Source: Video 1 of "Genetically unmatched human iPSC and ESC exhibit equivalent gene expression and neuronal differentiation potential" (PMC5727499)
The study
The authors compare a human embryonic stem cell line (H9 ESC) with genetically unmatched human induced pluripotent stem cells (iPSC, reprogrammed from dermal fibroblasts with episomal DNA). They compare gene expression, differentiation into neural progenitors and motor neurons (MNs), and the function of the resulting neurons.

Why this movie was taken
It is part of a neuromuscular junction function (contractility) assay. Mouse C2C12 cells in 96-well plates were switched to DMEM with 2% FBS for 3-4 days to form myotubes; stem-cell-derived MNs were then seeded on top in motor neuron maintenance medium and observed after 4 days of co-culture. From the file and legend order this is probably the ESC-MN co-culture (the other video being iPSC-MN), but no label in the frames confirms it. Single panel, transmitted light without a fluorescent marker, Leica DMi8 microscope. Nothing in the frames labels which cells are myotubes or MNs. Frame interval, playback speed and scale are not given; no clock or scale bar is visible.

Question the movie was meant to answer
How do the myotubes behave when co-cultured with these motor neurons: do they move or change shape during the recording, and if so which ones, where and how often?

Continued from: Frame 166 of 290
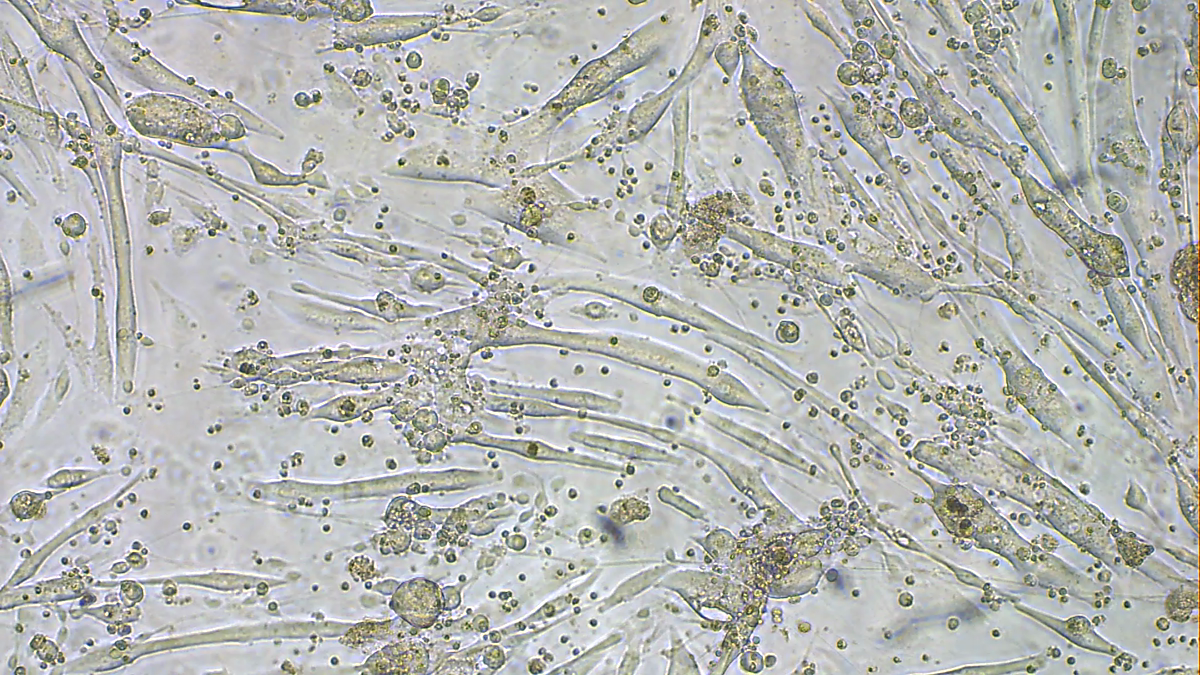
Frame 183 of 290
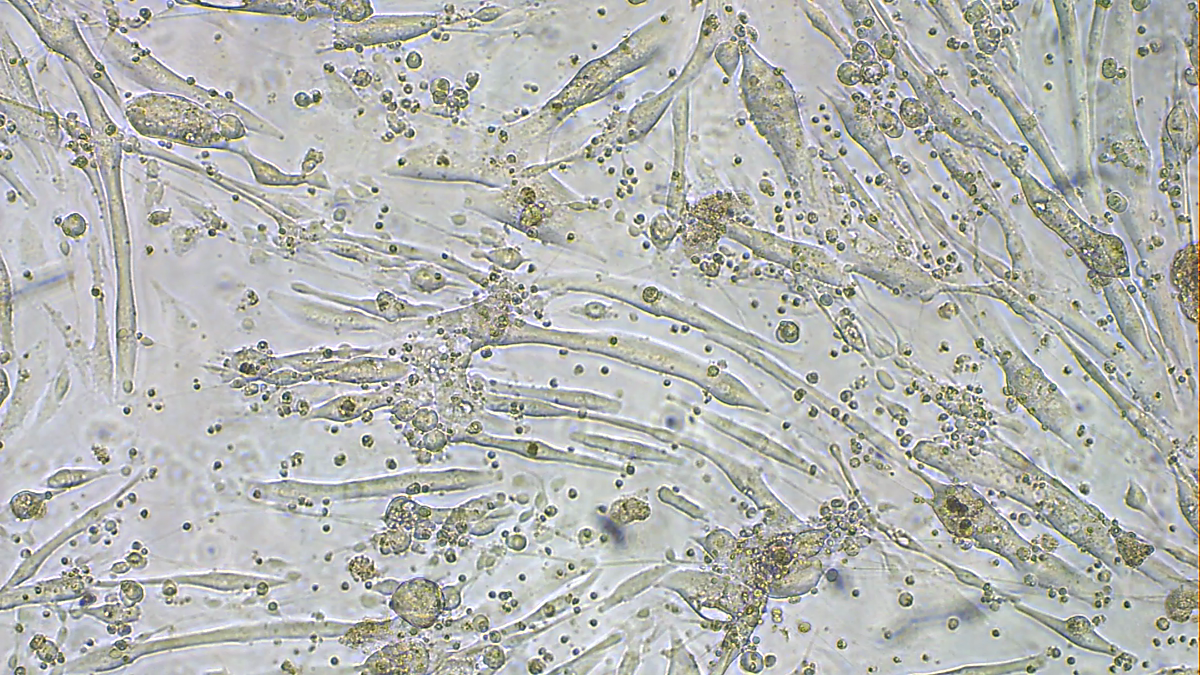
The central myotube twitches for a fourth time: the pull toward its broad end begins at frame 182 and peaks at 183, drawing in the vacuole-rich cluster from one side and the shaft from the other. The size and direction match the earlier twitches, but the wait is shorter, 31 frames after 46 and 47. The fibre is therefore firing sooner than before, while each contraction keeps its strength. That pattern suggests a change in how often the trigger reaches threshold, with the sarcomeres responding as before.

The crowded-side pair speeds up as well. It beats near frames 168 and 179, 11 frames apart after many cycles at about 14. The granular myotube beside the large round cell beats near 175, still about 12 to 13 frames after its last beat. A shared influence could have quickened the first two, such as more neuronal firing or a change in the medium or temperature, but the third site's constancy argues against a culture-wide effect, and coincidence is possible.

The fibre's tip and the isolated myotube below keep their places.

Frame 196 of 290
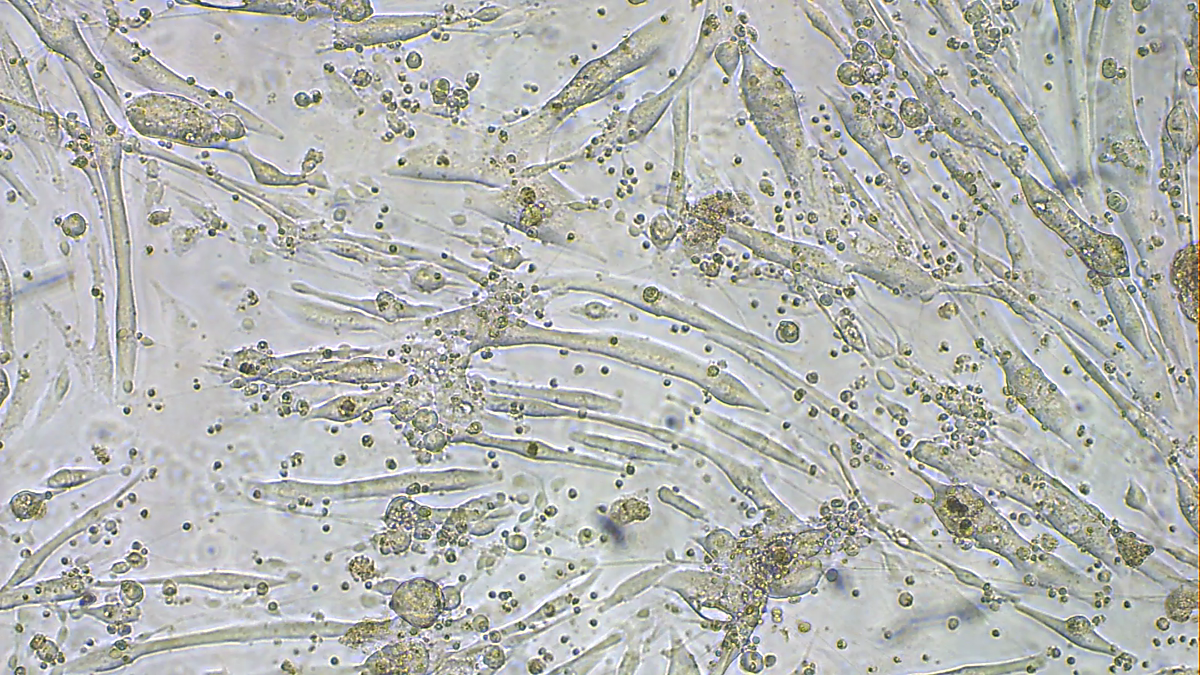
A new fibre contracts as the central one relaxes. The central myotube is partly released at frame 184 and mostly back by 185 to 186. At 187 the swollen myotube with dark granules, on the crowded side, shortens abruptly: its broad granular end and its lower shaft move toward each other along the fibre axis. The pull is held at 188, has eased by 190 and is mostly released by 191. Movement of the two parts in opposite directions shows active shortening of this fibre, since a passive tug would carry both the same way.

It is quiet in all earlier frames, so it was excitable muscle without a trigger, or below threshold, until now. Its contraction starts five frames after the central fibre's, and the two lie far apart with resting myotubes between them, so direct mechanical pulling is unlikely. They might share a neuron, or the timing might be chance.

The crowded-side pair beats near 189, still at its quickened spacing of about 10 frames, and the granular myotube beside the large round cell near 187. The isolated myotube below keeps its length.

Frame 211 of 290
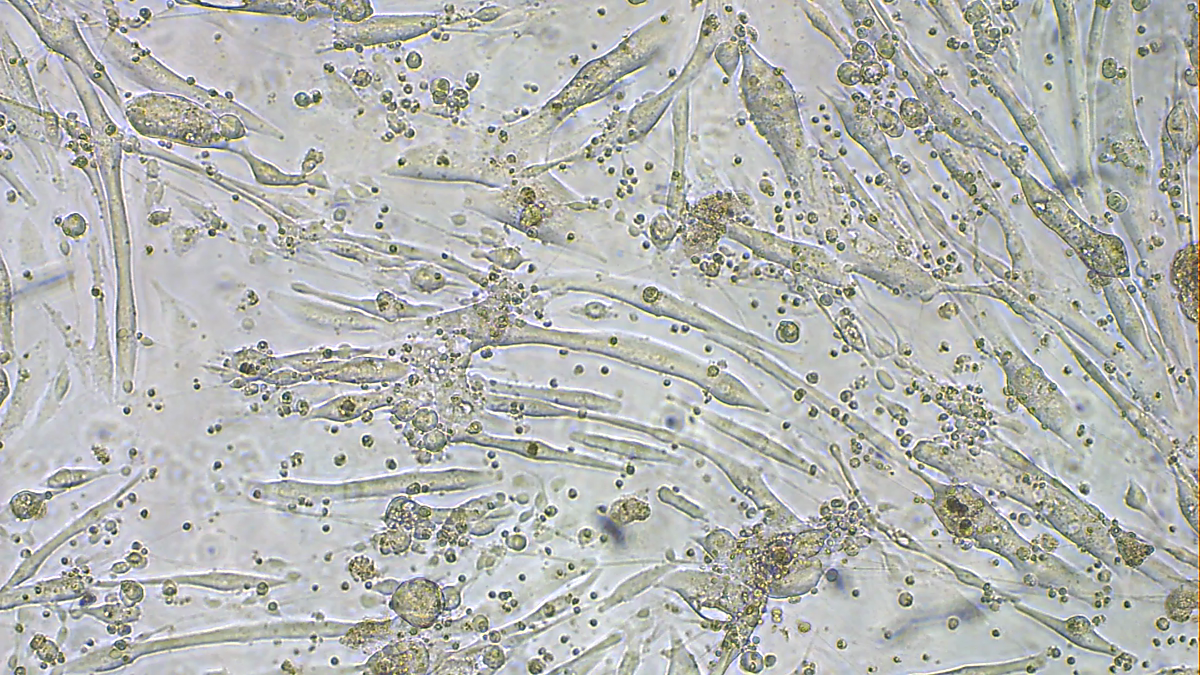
The central myotube begins its fifth twitch at the very end of this interval. It rests through frame 210, and at 211 the vacuole-rich cluster is pulled toward the broad end, reaching a little over half of the usual displacement, so the contraction is still developing. It comes 29 frames after the fourth twitch, which followed the third by 31, so the faster pace has been sustained. Its early intervals were 46 and 47 frames. A firing motor neuron could quicken in this way, and so could a myotube whose resting membrane has drifted closer to threshold.

The swollen myotube with dark granules, which contracted at 187, does not repeat here. The crowded-side pair beats near 200 and is drawing in again at 211, so its spacing has lengthened to about 11 to 12 frames. The granular myotube beside the large round cell beats near 199 and 211. Three sites are thus active at 211, but their different spacings mean that such coincidences must occur from time to time, so this is not evidence of a common trigger.

The fibre's tip and the isolated myotube below keep their places.

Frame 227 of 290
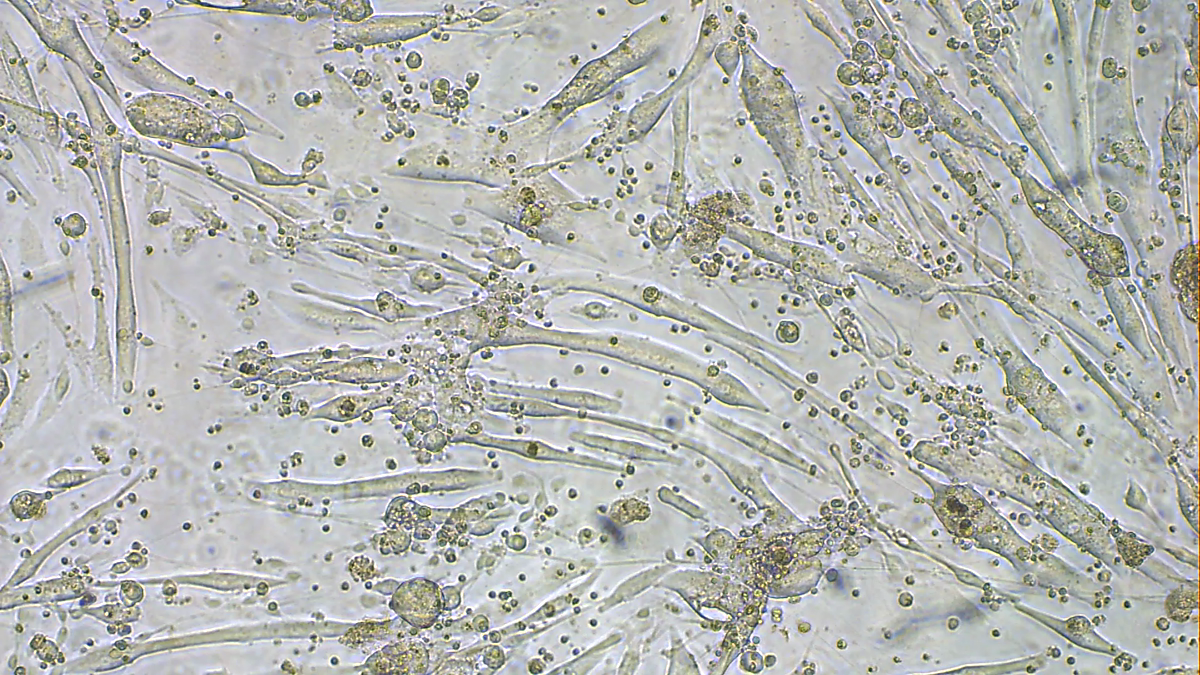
The central myotube finishes its fifth twitch: the pull toward its broad end peaks at frame 212, eases through 213 and 214 and is mostly gone by 215. It then rests.

Two fibres at the margins become active. At the sparse edge, the fibre running past the swollen granular cell shifts along its axis at frames 222 to 224 and returns by 225, the same movement it made at 42 to 44. The wait between the two was about 180 frames, so this fibre fires rarely. Its pull is held flat for three frames before release, longer than the central fibre's peak, perhaps from a short train of activations or a slower calcium decline. A fibre entering the crowded side from the edge of the field then bows sideways from about 224 and straightens only gradually. It may be contracting or being tugged by muscle outside the field.

The crowded-side pair beats near 212 and 225, its spacing lengthening toward the original 14 frames, and the granular myotube beside the large round cell near 223. Contractility is widespread, though its timing remains local to each fibre.

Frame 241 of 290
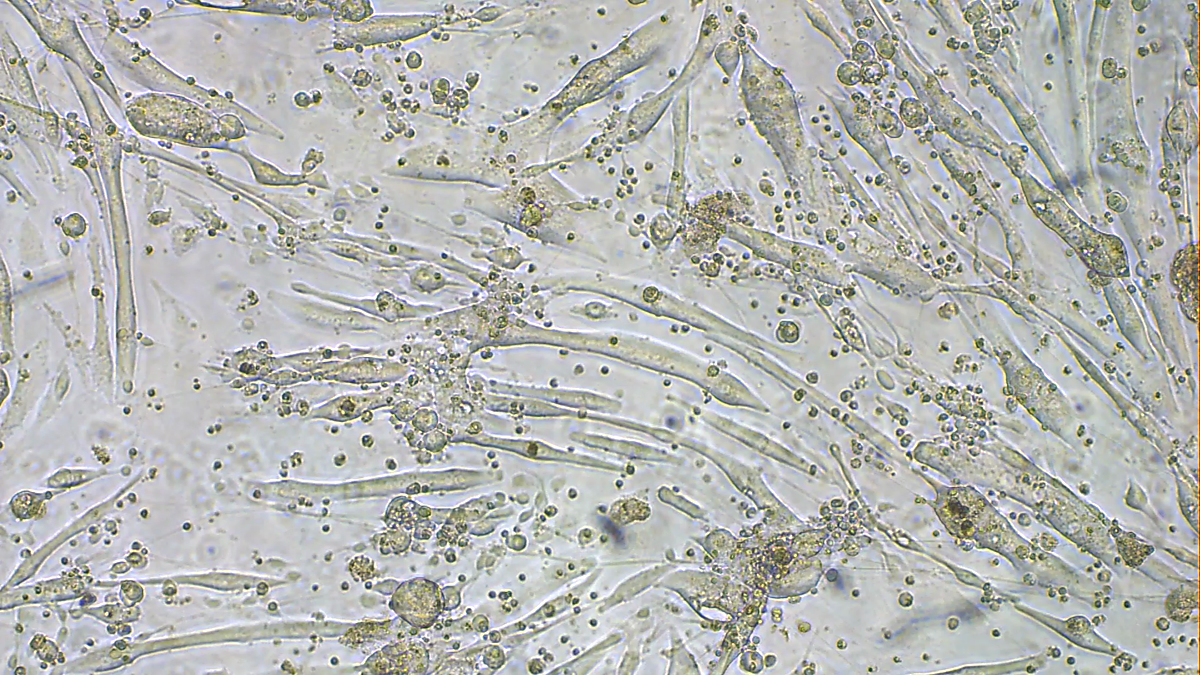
The central myotube twitches for a sixth time, and the swollen crowded-side myotube follows. At frame 235 the vacuole-rich cluster is pulled toward the central fibre's broad end, peaking at 236 and mostly back by 239, just 24 frames after the fifth twitch and its shortest interval so far. At 239 the swollen myotube with dark granules shortens, its two ends moving toward each other, and holds near its peak at 240 and 241.

This repeats the order seen earlier, when the swollen fibre contracted at 187, five frames after the central twitch at 182. Here the delay is four. The recurrence makes a link more plausible, perhaps a shared neuron or a common branch with unequal delays. A passive tug is unlikely, because the fibres between them stay still and the swollen one shortens actively. The fifth central twitch, at 211, had no such follower, so any link is unreliable.

The crowded-side pair beats near 237 and the granular myotube beside the large round cell near 236, each on its usual schedule. The isolated myotube below keeps its length.

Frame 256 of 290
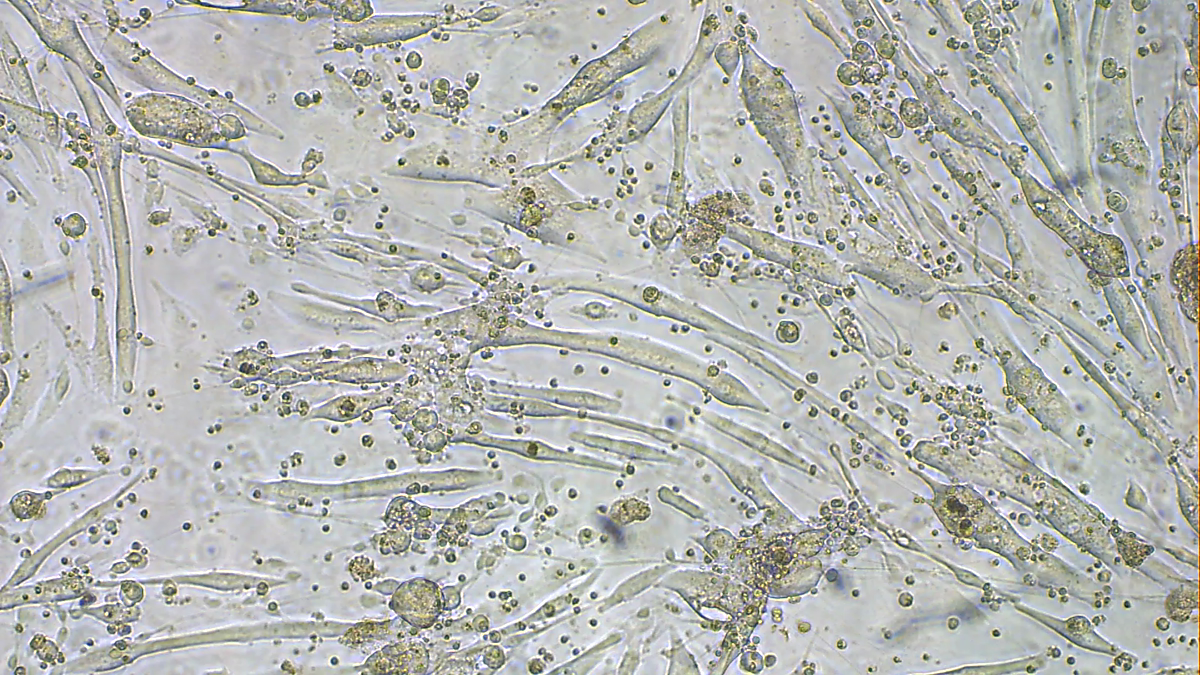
The two fibres that contracted most strongly in the last interval now rest. The swollen myotube with dark granules releases from its pull by about frame 243, and its broad end and shaft move back apart as calcium is presumably cleared and the stretched attachments recoil. The central myotube stays relaxed throughout: its vacuole-rich cluster keeps its place, and about 20 frames have passed since the twitch at 235. That is still shorter than any of its earlier intervals, so the pause is not evidence that its activity has stopped.

The two pacemaking sites carry on. The crowded-side pair draws in near 250, about 13 frames after its last beat and close to its original spacing, so the quickening between about 157 and 200 was temporary. The granular myotube beside the large round cell beats near 248, as regularly as at the start.

The sparse-edge fibres and the isolated myotube below do not move. Small beats in some fibres and rare, larger twitches in others persist side by side, and nothing here shows whether neurons or the muscle set either pattern.

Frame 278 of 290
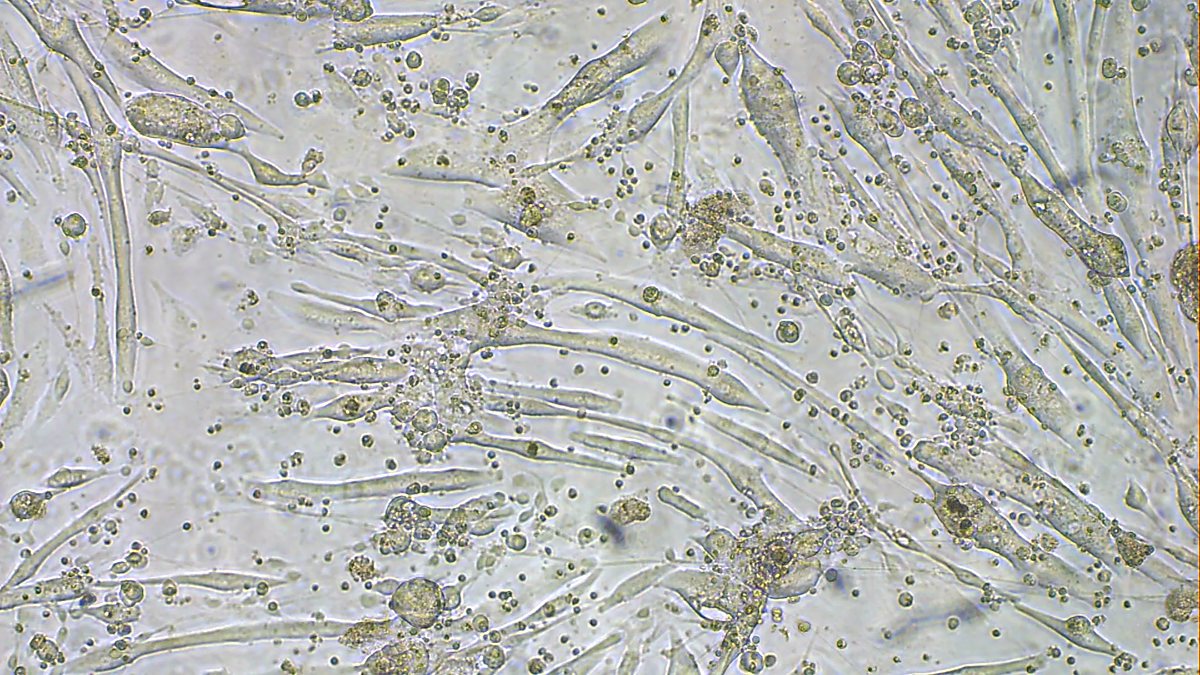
This is the most active stretch so far. The central myotube twitches for the seventh time, beginning at frame 265, held at 266 and 267 and mostly back by 269, 30 frames after the sixth. The swollen crowded-side myotube shortens at 268, peaks at 269 and releases by about 272. It has now followed the central fibre by three to five frames on three occasions, which strengthens the case for a shared input or indirect coupling, although four central twitches had no follower.

The sparse-edge fibre beside the swollen granular cell pulls at 274 to 276 and returns by 277, about 51 frames after its last event. Then, at 277 to 278, a fibre that had been silent contracts strongly: a short spindle-shaped myotube entering the vacuole-rich cluster is drawn into it, while a thin myotube across the cluster is drawn in from the other side, so the contracting part probably lies under the cluster. A distant granular clump shifts slightly at the same time.

The crowded-side pair beats near 264 and 278, and the granular myotube beside the large round cell near 261 and 273. The isolated myotube below keeps its length.

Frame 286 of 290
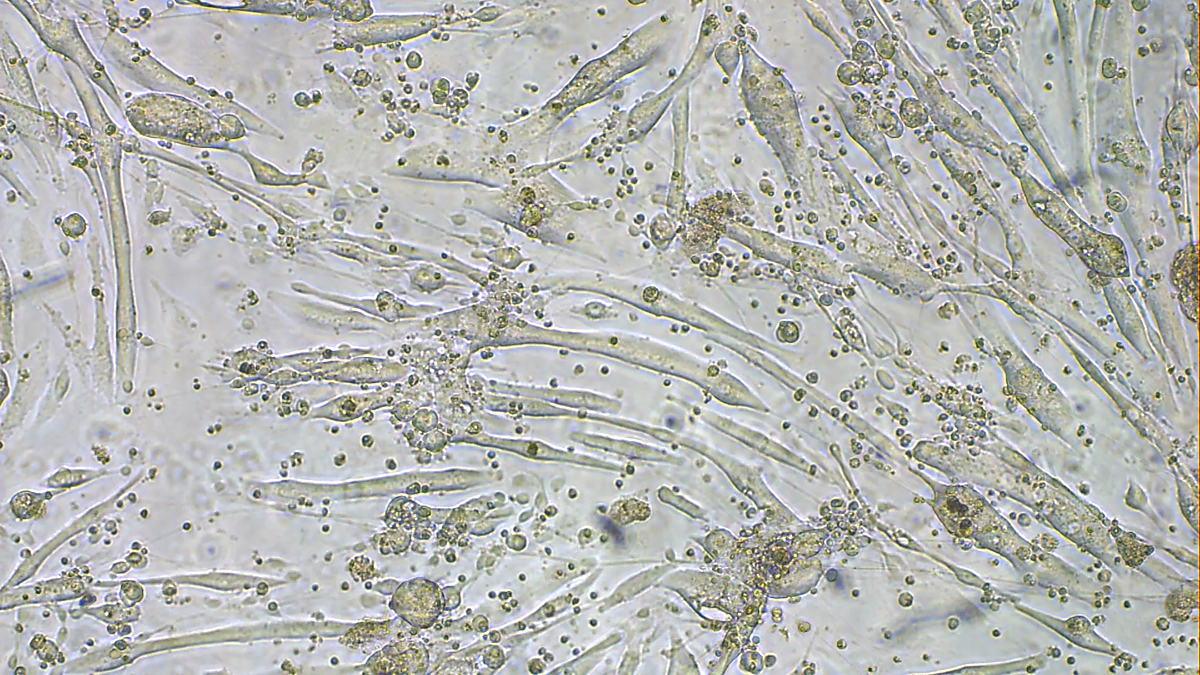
The contraction beneath the vacuole-rich cluster peaks and relaxes. At frame 279 the short spindle-shaped myotube on one side and the thin myotube on the other are drawn in furthest, by about a sixth of the spindle's width, the largest movement of the recording so far. Because they move in opposite directions toward the cluster, the two visible fibres are probably ends of one myotube, or are joined through contracting muscle hidden under it. They spring back quickly at first and then slowly. By 286 about a quarter of the displacement remains, a longer tail than the central fibre shows, perhaps because the larger pull stretched or partly rearranged its attachments.

The distant granular clump that shifted with it also eases back. Their shared timing could reflect common input, a connecting fibre or chance.

The central myotube's broad end stays relaxed, about 21 frames after its last twitch began, and the swollen crowded-side fibre rests as well. The granular myotube beside the large round cell beats near 285, on schedule. Without acetylcholine-receptor block or a muscle-only control, the trigger stays unresolved.

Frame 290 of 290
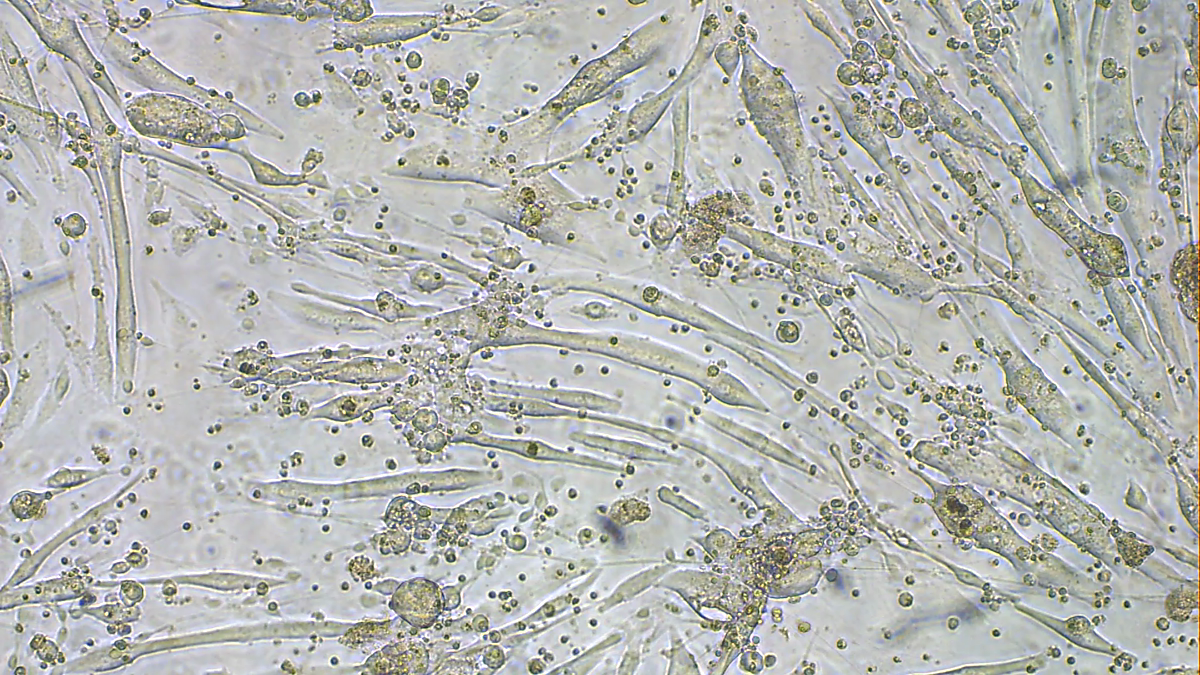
The myotubes end the recording between contractions, with no new twitch in these last consecutive frames. The granular myotube beside the large round cell is finishing the relaxation that followed its beat near 285, and the spindle-shaped myotube entering the vacuole-rich cluster has not quite regained its resting place after its strong pull at 279. The central myotube, the swollen crowded-side fibre and the crowded-side pair are at rest. The pair last beat near 278 and would next be due just after the recording ends, so this quiet is only a gap between cycles.

The recording therefore shows sporadic and rhythmic contraction in several separate myotubes, with many others, including the isolated one below the cluster, never shortening visibly. Such patchiness could mean that few myotubes receive effective input, or that few have sarcomeres and calcium stores mature enough to shorten. Different rhythms in different fibres rule out one common pacemaker. They are compatible with separate motor neuron inputs, but also with spontaneous activity, so these frames do not show that the motor neurons caused the contractions.

